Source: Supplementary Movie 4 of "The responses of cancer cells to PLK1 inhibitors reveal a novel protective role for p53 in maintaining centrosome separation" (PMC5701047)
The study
The authors treat human cancer cell lines that have or lack the tumour suppressor p53 with drugs that inhibit PLK1, a kinase with several roles in mitosis, and test whether p53 status changes how the cells respond.

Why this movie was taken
It is one of a set of four live recordings of HCT116 colon carcinoma cells, with or without p53, untreated or drug-treated. This one shows HCT116 p53-/- cells (TP53 gene deleted) with the PLK1 inhibitor GSK461364 at 20 nM. DNA is stained with SiR-DNA (far red, shown in grey), so the signal shows nuclei and chromosomes; spindles and centrosomes are not labelled. Single panel, widefield microscope, 40x oil objective, 4 optical sections 5 µm apart; how they were combined is not stated. Images were taken every 4 min. The paper gives 250 time points, but this file has 224 frames, so which part of the recording is shown is unsure. No clock or scale bar is printed.

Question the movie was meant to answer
When these cells enter mitosis in the presence of the drug, how are their chromosomes arranged, how long do they stay in mitosis, and what becomes of each cell?

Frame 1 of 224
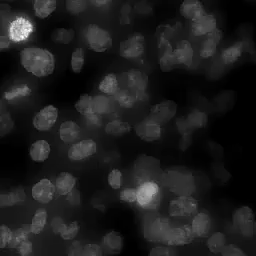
These HCT116 colon carcinoma cells cycle without p53, and SiR-DNA reports only how their DNA is packed and placed. Normally, PLK1 helps centrosomes mature and build a bipolar spindle, helps kinetochores attach stably to microtubules, and later supports cytokinesis. Chromosomes that lack proper attachment keep the spindle assembly checkpoint on, which restrains APC/C-Cdc20 and delays anaphase. GSK461364 at 20 nM should weaken these steps, perhaps only partly. The movie asks whether chromosomes still align, how long the checkpoint holds, and whether cells divide, die or slip out of mitosis undivided. Cells lacking p53 cannot use it to arrest or die after a faulty mitosis.

Most cells are now in interphase, with smooth-edged nuclei and dim, decondensed chromatin. Nuclear size varies, and one especially large nucleus may be polyploid, though a flattened cell would look similar. At least one cell is probably in mitosis: its chromatin forms a compact bar, like a metaphase plate seen edge-on, which would imply a spindle able to align most chromosomes. A nearby cell has intensely stained, granular, rounded chromatin, either late prophase, prometaphase or a plate seen end-on. Another bright, smooth, oval nucleus shows neither chromosome bodies nor fragments, so bright interphase chromatin fits better than mitosis or death.

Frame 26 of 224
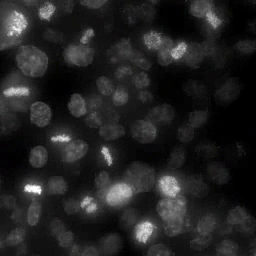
Cells are now entering mitosis faster than they leave it: about a dozen hold condensed chromosomes after 100 minutes, as expected if weakened PLK1 activity prolongs checkpoint signalling. Alignment itself is quick. Four cells that begin condensing between frames 9 and 20 gather their chromosomes into narrow plates, so bipolar spindles can probably still form at 20 nM. Two larger cells low in the field also form bars by frames 14 to 16, then broaden again, through tilting or loosened alignment. The plate present from the start has not separated, perhaps because a few kinetochores lack stable attachment. The granular cell proves mitotic but stays a rounded disc until it turns irregular by frame 26, so its polarity is unresolved.

Arrest is not universal. A central cell condenses at frame 7 and parts into two clean chromatin sets at frame 14, only about 28 minutes later; two dimmer nuclei follow by frame 20. One of the narrow plates thickens from frame 21 and is two masses by 26, probably early anaphase.

The bright, smooth oval nucleus stays intact, as expected of interphase chromatin.

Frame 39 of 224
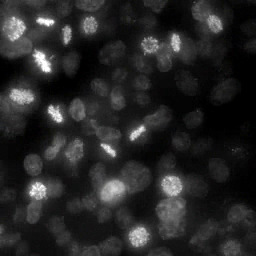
Chromosome alignment is still quick in this drug, and cells differ mainly in when they leave mitosis. At least three nuclei that were interphase-like or in early prophase condensed, lost their smooth outline by frame 30 and formed plates within about 12 to 20 minutes, so their remaining PLK1 activity probably supports bipolar spindles. The largest makes an unusually long plate, consistent with extra DNA, and a probable stray chromosome lies beside it at the end.

Two cells exit. The two-part mass separates cleanly and dims, confirming anaphase. The other plate contracts into a dense block at frames 28 to 30, then fades into two lobes by 33 that still touch at 39, so its chromosome sets part less cleanly; bridged or tilted anaphase fits better than a single slipped nucleus.

Others stay condensed, including two rounded masses low in the field that now form rosettes. These could be monopolar spindles or plates seen along the pole axis. Two cells favour the second reading: one narrow plate became a rosette about as wide as the plate was long, and the disc present from the start turned into a bar with strays at frames 28 to 33 before rounding up again. Prolonged checkpoint signalling would explain the delay; no death is evident.

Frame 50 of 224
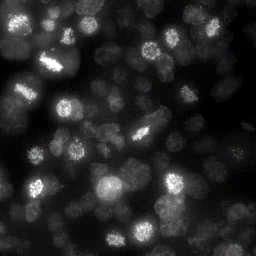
Chromosome alignment continues to outpace mitotic exit. Two narrow plates split between frames 41 and 45 and their chromatin soon dims into daughters, so some cells still satisfy the checkpoint and activate APC/C, and once triggered, separation takes only minutes. One parts cleanly at frames 42 to 43. The other contracts into a dense block, becomes X-shaped at 43 and leaves two wedge-shaped masses joined tip to tip at 45, as if some chromatin still bridges them. Meanwhile, at least four nuclei condense and enter mitosis. One low in the field forms a plate by frame 45, while another still has a ring-like arrangement with stray chromosomes about 36 minutes after losing its smooth outline.

Among the delayed cells, one repeatedly alternates between a narrow bar and a round rosette, strengthening the earlier case for a rotating bipolar spindle. Another rosette becomes a thick bar, so rosettes alone do not show monopolarity; the two large lower ones remain unresolved. The long plate persists for the whole 44 minutes although its obvious stray chromosome is no longer distinct by frame 45. Few unattached kinetochores, perhaps hidden within the plate, could sustain its checkpoint. No cell clearly dies or slips out undivided.

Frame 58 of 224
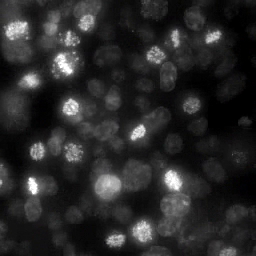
Prolonged arrest now seems to be damaging mitosis. I see no clear anaphase in these 32 minutes, so most delayed cells probably still have an active checkpoint. The longest plate stays a bar until about frame 54 but sheds small chromatin pieces, the first beside it from frame 50 and more on both sides from 53. It rounds into a disc at 55 to 56 and is a thick bar amid scattered chromosomes by 58. Its small neighbour scatters similarly. Spindle rotation alone cannot explain the detached pieces. Cohesion fatigue, in which spindle pulling gradually parts sister chromatids before anaphase, is a strong candidate: other human cells held in metaphase scatter their chromosomes this way (PMC3149067). Failing kinetochore attachments could also do this, and SiR-DNA cannot distinguish single from paired chromatids.

A second large plate, held since the recording began, thickens at 55 and contracts by 57 into a smooth, compact mass while the faint rounded outline of the cell fades; it blurs by 58. After at least 3.7 hours in mitosis it may be starting to leave or to die. Contraction alone cannot tell these apart, and no fragments are seen.

Elsewhere, cells still switch between bars and rosettes, fitting rotating spindles.

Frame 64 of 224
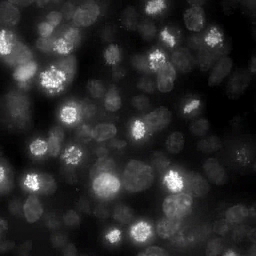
Mitotic exit by anaphase remains stalled: no plate clearly separates in these 24 minutes, while more cells enter mitosis. One nucleus at the upper edge condenses from about frame 59 and soon forms a thick bar; a second, dim and granular at frame 62, contracts by frame 64.

The largest arrested cell loses its remaining bar by frame 60 or 61, and its chromosomes stay spread as many small, separate bodies without realigning. This strengthens the case for cohesion fatigue: parted chromatids could not biorient again, and new attachment errors would keep the checkpoint active. Complete attachment failure remains possible. A plate at upper right also widens and acquires outlying pieces, perhaps beginning to scatter, whereas other bar-to-rosette changes still fit rotation.

The second large plate that had contracted is now leaving mitosis rather than dying. Its chromatin is a dense wedge with a small dim knob at frames 59 to 60, then expands into one broader, dimmer, smooth oval by 62 to 64 without fragmenting and with no sister set beside it. Slippage into one undivided nucleus fits best: cyclin B would have fallen although the chromosomes never separated. A daughter hidden along the optical axis remains possible.

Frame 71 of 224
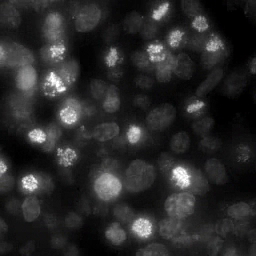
More arrested cells leave mitosis without a visible anaphase. The small plate at the lower edge contracts by frames 65 to 66 and becomes a dimmer, smoother lobed body from 67. The central arrested plate contracts into a very dense, smooth bar at 68 to 69, its chromatin covering little more than half its earlier area, and spreads into a dimmer oval by 71. Slippage, with cyclin B falling despite an active checkpoint, would give such undivided nuclei. Early death, or anaphase with a daughter set hidden along the optical axis, remains possible.

The largest cell partly realigns: between frames 67 and 69 its scattered bodies give way to a thick bar flanked by stray chromosomes. Its spindle probably kept some chromosomes bioriented and rotated, making complete attachment failure less likely; cohesion fatigue could still explain the strays.

Meanwhile, one nucleus at the upper right condenses into a rosette, and the previously contracting nucleus forms an irregular bar with outlying chromosomes.

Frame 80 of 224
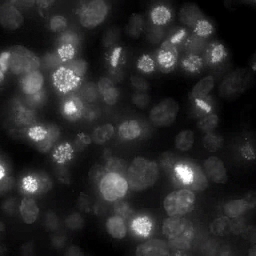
Mitotic slippage is now the best explanation for the central cell's exit. Its dense chromatin dims and expands from frame 73, forming one rounded, textured nucleus by 79 to 80, with no separate sister set visible. The small cell at the lower edge likewise resolves from a lobed body into a single smooth nucleus. Both argue against early death, although a hidden daughter remains possible. Without p53, such cells could re-enter the cycle with doubled DNA, but this is not yet seen.

A third arrested cell, a rosette until about frame 75, compacts by 79 into a dense, smooth, shrunken mass that dims slightly by 80. It may be starting the same exit, or dying.

Elsewhere, the checkpoint probably holds, since no anaphase is clear. The largest cell's bar again becomes a broad disc of separate bodies by frame 74, fitting renewed rotation or lost alignment. Two upper-right nuclei condense from about frame 73 but remain scattered, while an upper-central bar tightens into a narrow plate with strays still outside it.

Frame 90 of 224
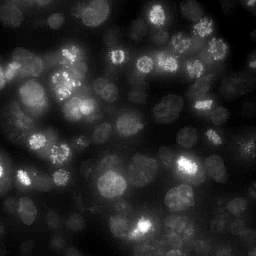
Slippage-like exits continue as more cells enter mitosis. The third arrested cell now probably follows the same route: its dense mass leaves focus at frame 81, reappears lobed at 83, then smooths and dims. The rounder, fainter nucleus beside it is probably a neighbour rather than a daughter, because a dim nucleus already overlapped this cell before its chromatin contracted. This looks more like chromatin decondensing than fragmenting in death, though a second set lost to focus is possible. The earlier slipped central nucleus stays single and interphase-like. The bright rosette near the lower edge contracts by 88 and elongates irregularly by 90, perhaps starting to exit or die.

Entry and alignment persist: a granular nucleus at right condenses around 83 and forms a bar by 88, while one at lower left remains in prometaphase. A lower-left rosette becomes a bar with one stray, favouring bipolarity there. The narrow upper-central plate opens into a hollow square at 90, either ring-shaped chromosomes rotating or early anaphase. The largest cell remains scattered.

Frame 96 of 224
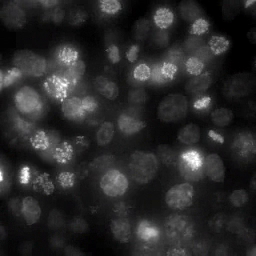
The checkpoint can still be satisfied in this drug: the upper-central cell divides its chromosomes, the first clear anaphase since about frame 45. Its hollow square was early anaphase, not a rotating ring, because two sets part at frame 91, move apart within about 8 minutes and dim by 96 as the chromatin probably decondenses. It had held a narrow plate with strays since about frame 80, so APC/C activation came late but acted fast. A small knob on one daughter may be a former stray, though mis-segregation is not shown.

The cell near the lower edge exits differently: its dense mass loosens, dims and smooths without separating, favouring slippage over death.

Entry continues. A nucleus beside the lower-left plate becomes granular and breaks into scattered chromosomes by 96, and one at the upper edge probably condenses around 93. Two right-hand plates hold, several rosettes remain arrested, and the top cell's bar becomes a rosette, fitting rotation. The largest cell regains an irregular central cluster amid strays, but does not exit.

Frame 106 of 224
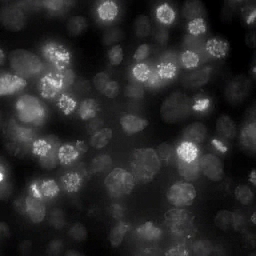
The checkpoint again holds nearly every mitotic cell: none divides its chromosomes in these 40 minutes, yet entry continues. The clearest entry is the rounder nucleus just below the largest cell. Its chromatin condenses against the nuclear envelope as a beaded rim by frame 99, a typical late prophase. By 101 the outline is gone and chromosomes lie in an irregular cluster, which rounds into a rosette by 103. Low PLK1 activity therefore still permits envelope breakdown within about 8 minutes. Because this nucleus condenses while the slipped nucleus touching it stays smooth, the pair is two cells and not the daughters of one. The lower-left entrant also gathers its scattered chromosomes into a rosette, but neither forms a clear plate yet.

The two right-hand plates persist unsplit, while the bright bar below them becomes a rosette, consistent with rotation. At upper left, a rosette loosens into an irregular bar with outlying chromosomes beside the still-scattered largest cell, suggesting imperfect alignment or early cohesion fatigue.

The upper-central daughters become two smooth, dim nuclei, confirming completed chromosome separation, though cytokinesis is unseen. The lower cell fades into one lobed mass without fragmenting, further supporting slippage.

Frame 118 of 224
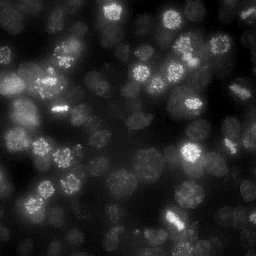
Cells in this drug still enter mitosis and build plates quickly; it is anaphase that stays blocked. The nucleus low in the field, still threadlike at frame 108, becomes a rosette by 110, a thick bar by 112 and a narrow plate by 114, within about 24 minutes. A right-hand nucleus condenses around 112 to 114 and forms a bar by 116. The entrant below the largest cell also turns from rosette to narrow plate by 110, so its rosette was not a lasting monopolar state. These cells probably retain enough PLK1 activity for bipolarity, while incomplete attachments keep the checkpoint on.

The exception is an upper-right rosette that contracts from 112, its area halving into a dense, smooth mass by 116, and is two-lobed by 118. This resembles the start of earlier slippage-like exits, though death or a poorly resolved anaphase remains possible. The slipped cell near the lower edge does not keep a single smooth nucleus: from about 110 it has lobes with a small bright body beside them. A micronucleus holding unaligned chromosomes is plausible, but late fragmentation or dye gathered in a vesicle would look alike.

The largest cell again shows a bar amid strays, and its upper neighbour similarly has outlying chromosomes. Their spindles probably hold some chromosomes bioriented while others stay unaligned, consistent with cohesion fatigue.

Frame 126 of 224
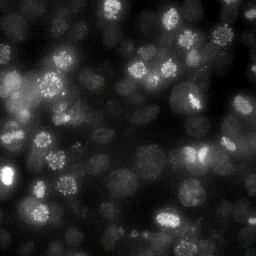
Cells are starting to leave mitosis again, by routes that look different. In the bright cell right of centre, chromatin contracts from a rosette into a dense ball by frames 121 to 122, turns four-cornered at 123, and becomes two smooth, similar, dimming masses by 125. This is probably a late anaphase after APC/C activation, though slippage into a cleft nucleus remains possible. Contraction alone therefore does not identify slippage, so my earlier readings rest on the single nucleus that follows. The upper-right exiting cell meets that test, relaxing into one dim, smooth oval.

The plate below the largest cell thickens and condenses by 123, then becomes a dimmer lobed mass with an adjoining piece by 125. This could be slippage with uneven nuclear reformation, or a faulty, poorly resolved anaphase.

Entry persists: a granular nucleus near the left edge forms a broad bar by 123, with fainter chromatin on both sides. Other arrested cells still trade bars and rosettes, and the largest cell again scatters. A very dense mass appears at the left edge by 125; its fate is unclear.

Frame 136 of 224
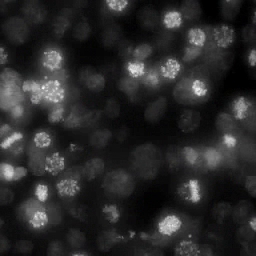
Cells in this drug can still separate chromosomes once the checkpoint releases. The bright cell right of centre now settles as anaphase rather than a cleft nucleus: its two masses move clearly apart and dim as their chromatin decondenses. The dense mass at the left edge becomes lobed by frame 128, then forms a smooth body beside a dimmer one. It has left mitosis without obvious fragmentation, but uneven division and slippage into a lobed nucleus both fit.

Entry continues. A large nucleus low on the right, granular by 131, scatters its chromosomes by 133 and forms a long bar by 136, with many chromosomes still on one side. Most of its kinetochores probably attach quickly, but stragglers should keep the checkpoint on. A small nucleus at lower centre and probably one beside the largest cell also condense.

The narrow plate at right broadens into a rosette, fitting rotation. The plate below it contracts from 134 into a smoother mass, perhaps starting to exit or turning.

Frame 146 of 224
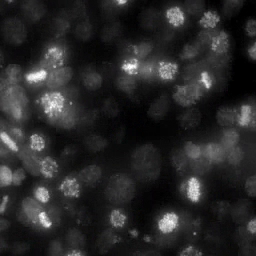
Chromosome alignment is again the step this drug spares. The nucleus beside the largest cell, an irregular cluster at frame 138, becomes a wedge by 139, a bar by 141 and a narrow plate by 143. The large nucleus low on the right draws most of its one-sided stragglers into a thick plate. At lower centre, the small entrant gathers into a rosette, so its polarity is unresolved. The left-edge plate swings through a large angle while staying narrow, the most direct evidence yet that arrested cells rotate intact bipolar spindles.

The contracting cell at right does leave mitosis: its chromatin dims from 138 and becomes two similar, faint bodies. Late anaphase is likely, though a clear separating pair is not seen, so slippage into a lobed nucleus remains possible.

The largest cell holds a denser cluster with small bodies on opposite sides, fitting unaligned chromosomes or parted chromatids near two poles. The central bar also has strays on both sides. Entry continues: the large nucleus beside the narrow right-hand plate turns clumpy by 146, probably condensing.

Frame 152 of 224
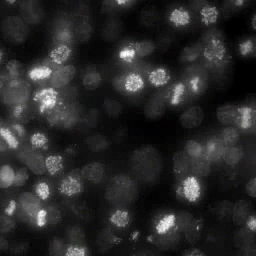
Chromosome alignment again outpaces mitotic exit: the clumpy nucleus beside the narrow right-hand plate was indeed entering mitosis. By frames 147 to 149 its chromosomes form a hollow ring, which closes into a broad bar at 150 and a narrower plate with a few strays by 151 to 152, about 12 minutes after the ring was clear. In other human cells, early prometaphase chromosomes often ring the growing spindle before moving inward, so this cell's remaining PLK1 activity probably supports a bipolar spindle and fast, though incomplete, attachment.

Next to the central bar, a blurred body sharpens into a full rosette by 150. It could be a new entrant, but an arrested cell rising into focus fits equally well. The central bar becomes denser yet keeps chromosomes to one side, and a bright rosette low in the field turns into a bar, fitting rotation.

I see no clear anaphase, slippage or death in these 24 minutes, so the checkpoint probably still holds in most arrested cells. The largest cell still has a dense clump amid scattered chromosomes.

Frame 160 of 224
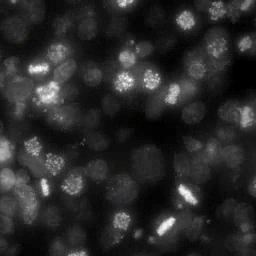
Cells in this drug continue to tighten their plates, while the upper-central arrested cell now leaves mitosis without visible anaphase. Its dense bar begins to soften by frames 153 to 155 and becomes one dimmer, smooth body by 160, so slippage is likely. Small granular bodies lie outside it, but they sit against an older interphase nucleus and were there before this exit, so they are not good evidence of chromosomes left out.

The largest cell may be starting to leave too. Its chromatin gathers at frames 153 to 157 into a dense hollow square, covering about two thirds of its earlier area, with two bands joined at the sides and strays beyond them. It then closes into a lobed clump and is dimming by 159 to 160. A failed separation or a tilted ring would both fit, and no two sets move apart.

The large lower-right cell loses most of its stragglers and shows a long, narrow plate with a probable stray, so even its many chromosomes can mostly biorient. Its neighbour also narrows, through alignment or rotation. Near the lower left, one small plate stays sharp; another is hidden by 160 as the smooth nucleus beside it turns textured, probably condensing, so its fate is open. No clear death is visible.

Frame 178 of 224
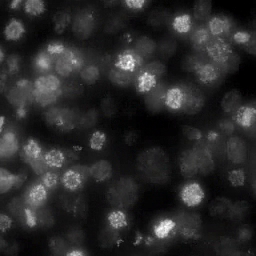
The largest arrested cell completes its exit from mitosis, more than eight hours after forming its plate. Its already dimming chromatin loses its sharp chromosome bodies by 166 to 169 and settles into one broad, lobed, smooth mass without fragmenting or showing two separating sets. This best fits slippage, with scattered chromosomes enclosed in a misshapen polyploid nucleus, although overlapping nuclei remain possible. The narrow plate above it also softens and dims from 166, but blur leaves its fate open.

Entry is brisk. At lower left, the textured nucleus condenses into a bar by 163 to 164 and is a rosette by 167, while the bar it had hidden sharpens again and stays condensed, so both cells are in mitosis. The other small plate there is sharp until about 163, then turns and blurs. A central nucleus, dim until 169, is granular by 172 and a ring-like rosette by 175 to 178. A nucleus near the upper-left edge condenses by 175, and one near the right edge goes from a ring at 174 to a bar by 176, so alignment can still take under 10 minutes.

The large lower-right plate gradually opens into a full disc, fitting rotation of an arrested spindle. Right of centre, the plate that formed near frame 150 stays a bar until about 172, then widens. No clear anaphase or death is visible.

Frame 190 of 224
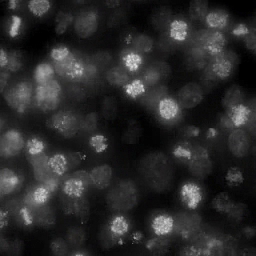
Spindle assembly still works while anaphase stays blocked, and another cell leaves mitosis undivided. The plate above the largest cell contracts into a dense, smooth cap at frames 179 to 181, then expands and dims into one smooth, rounded nucleus by 187 to 190, with no sister set beside it. Slippage fits best, about three hours after this cell condensed. I see no chromosome set clearly separate in these 48 minutes.

The clearest entry is right of centre, where a dim nucleus turns granular by frame 180, condenses into an irregular cluster by 182 to 184 and forms a bar with outlying chromosomes by 186 to 187, so its remaining PLK1 activity probably supports bipolar attachment within about 28 minutes.

Mitotic cells keep turning their plates: the upper-left rosette, condensed only about 40 minutes earlier, becomes a narrow bar by 186. The large lower-right disc returns to a bar by 186 to 188 with strays to one side, then broadens, while its neighbour opens from bar to disc by 190. The central disc stays face-on from 182. This cell held a bar from about 150 to 172, so a bipolar plate seen end-on is likelier than a spindle that never became bipolar, though later collapse is possible.

The largest cell's chromatin stays smooth and lobed without fragmenting, strengthening slippage; the scattered chromosomes nearby may belong to another mitotic cell coming into focus. A rosette near the upper right becomes notched at 190, through rotation or possible early anaphase.

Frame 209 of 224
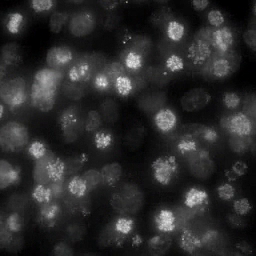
A very large nucleus at the centre of the field now enters mitosis, so an unusually large nucleus, probably with extra DNA, does not stop a cell without p53 from cycling in this drug. Its dim, expanded chromatin turns granular by frame 206 and becomes a broad, irregular chromosome mass with outlying bodies by 209, so packing takes roughly 12 minutes. It has been in view as one dim, slowly enlarging interphase nucleus since early in the recording, so its size does not come from a slippage filmed here. Two small neighbouring nuclei at lower right condense within about 16 minutes of each other, near frames 191 and 195, and stay as granular rosettes; they could be sisters.

Arrest persists elsewhere. The notched upper-right rosette stays one mass, which argues against the anaphase I raised. Another cell goes from disc to narrow bar to rosette, and the large lower-right pair again swap views, fitting rotating spindles. The central disc remains face-on for over 100 minutes; because it was a bar before, an end-on plate or a spindle that has since collapsed are both open.

The smooth, lobed mass at upper left now includes two overlapping slipped nuclei. Beside it, a cell shows two chromatin clumps at 209, either early anaphase or a tilted ring. I see no clear death.

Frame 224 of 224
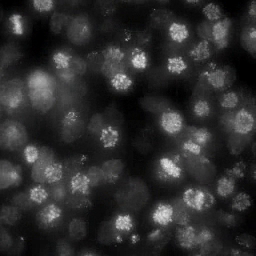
Mitotic arrest still dominates as the recording ends. The very large central cell packs its chromosomes into a broad disc by frames 211 to 214, then a thick bar by 218 to 219 and a narrower one by 222, with strays on both sides. Even with probably extra DNA, it appears to build a bipolar spindle, but unattached stragglers likely keep the checkpoint on. A smaller nucleus to its upper right goes from dim to compact between 214 and 217, another entry.

A mid-field cell instead loosens from an irregular bar at 214 into separate bodies around a hollow centre by 219 to 224, through failing attachment, cohesion fatigue or a turning ring. The round disc stays face-on, now for about 168 minutes. Its earlier bar argues that it once had two poles, so it is either a plate lying flat or a spindle that has collapsed to one pole. The two-clump cell I flagged fades together with a dense mitotic neighbour by 211 to 212, so both probably left focus and its fate stays unknown. One lower-right disc is cleft at 224, so early anaphase or tilt is possible. The slipped nuclei remain smooth and unfragmented.

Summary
SiR-DNA shows HCT116 cells without p53 entering mitosis normally but leaving it late. At the start nearly all nuclei are in interphase. By 100 minutes (frame 26) about a dozen cells hold condensed chromosomes, and many more do by 14.9 hours (frame 224), because entry continues while exit lags. Many entrants lose their smooth nuclear outline and form plates within about 12 to 24 minutes, so the PLK1 activity left at 20 nM probably supports bipolar spindles. A few stragglers or weakly attached kinetochores probably keep the assembly checkpoint on, holding back APC/C. Some cells still divide their chromosomes, the first only about 28 minutes after condensing (frames 7 to 14), most before 3 hours, with later anaphases near 6 and 8 hours; some sets part incompletely. Others, from about 3.7 hours, decondense into one nucleus, which fits slippage. The largest arrested cell scatters its plate from about 3.5 hours and exits undivided between about 10.5 and 11.8 hours. I saw no clear death; one slipped cell later shows small bright bodies beside its nucleus (from frame 110), which could be micronuclei, late fragments or dye in vesicles.

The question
The movie answers partly. Arrangement is fairly clear: many cells form plates, often with stray chromosomes, while others show rosettes or scatter (frames 64, 106, 152, 224). Rosettes can be plates seen along the spindle axis, and even the most persistent disc (182 to 224) was a bar earlier (150 to 172), so monopolarity stays unproven. Duration varies: some cells divide early, many hold for hours, and the largest stays mitotic for more than eight hours (about frames 30 to 160). Many are still arrested at the end, so their durations are minimums. Fates are mixed: anaphase (frames 14, 26 to 28, 41 to 45, 90 to 96, 121 to 136), probable slippage (56 to 64, 65 to 80, 112 to 126, 153 to 160, 157 to 178, 179 to 190) and others unresolved. In the untreated p53-null companion, early cells usually reach anaphase about 20 to 30 minutes after condensing, so the long holds here mostly reflect the drug, although a few cells arrest late even there. The drug-treated p53-positive companion shows far fewer condensed cells at any time. That is one field each, so it suggests but does not establish a p53 effect.

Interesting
Arrested cells repeatedly swap narrow bars for round rosettes, and the left-edge plate swings about 80 degrees while staying narrow (frames 136 to 144). Intact spindles probably rotate. An untreated arrested cell in the companion movie turns too, so rotation may come with long arrest rather than from PLK1 loss; it was also reported with chromosome scattering in other arrested cells (PMC3149067). I am fairly confident of rotation but not of its cause. Labelled tubulin and centrosomes, with finer optical sections, would test this.

The largest cell loses small chromatin pieces from an established plate (frames 50 to 58), later regaining a bar amid strays. Cohesion fatigue is plausible, with moderate to low confidence, since attachment failure also fits and PLK1 itself helps remove cohesin, so inhibiting it might strengthen cohesion. Kinetochore labels would show single or paired chromatids; depleting WAPL, which delayed scattering in other cells (PMC3149067), should delay it here if fatigue is the cause.

Chromatin contracts sharply just before several exits, to about one half to two thirds of its area within roughly 8 to 16 minutes (for example frames 66 to 69, 112 to 116, 120 to 122), whether two sets or one nucleus follow. I am confident of the contraction. It may mark APC/C activation in both routes, which is a guess; a cyclin B reporter would test it.

A very large nucleus enters mitosis at frames 206 to 209 and forms a bar with strays by 224. It was a single interphase nucleus since early in the movie, so it did not arise from a slippage filmed here. Its ploidy is a guess; DNA-content measurement and longer lineage tracking would show whether slipped cells cycle again.

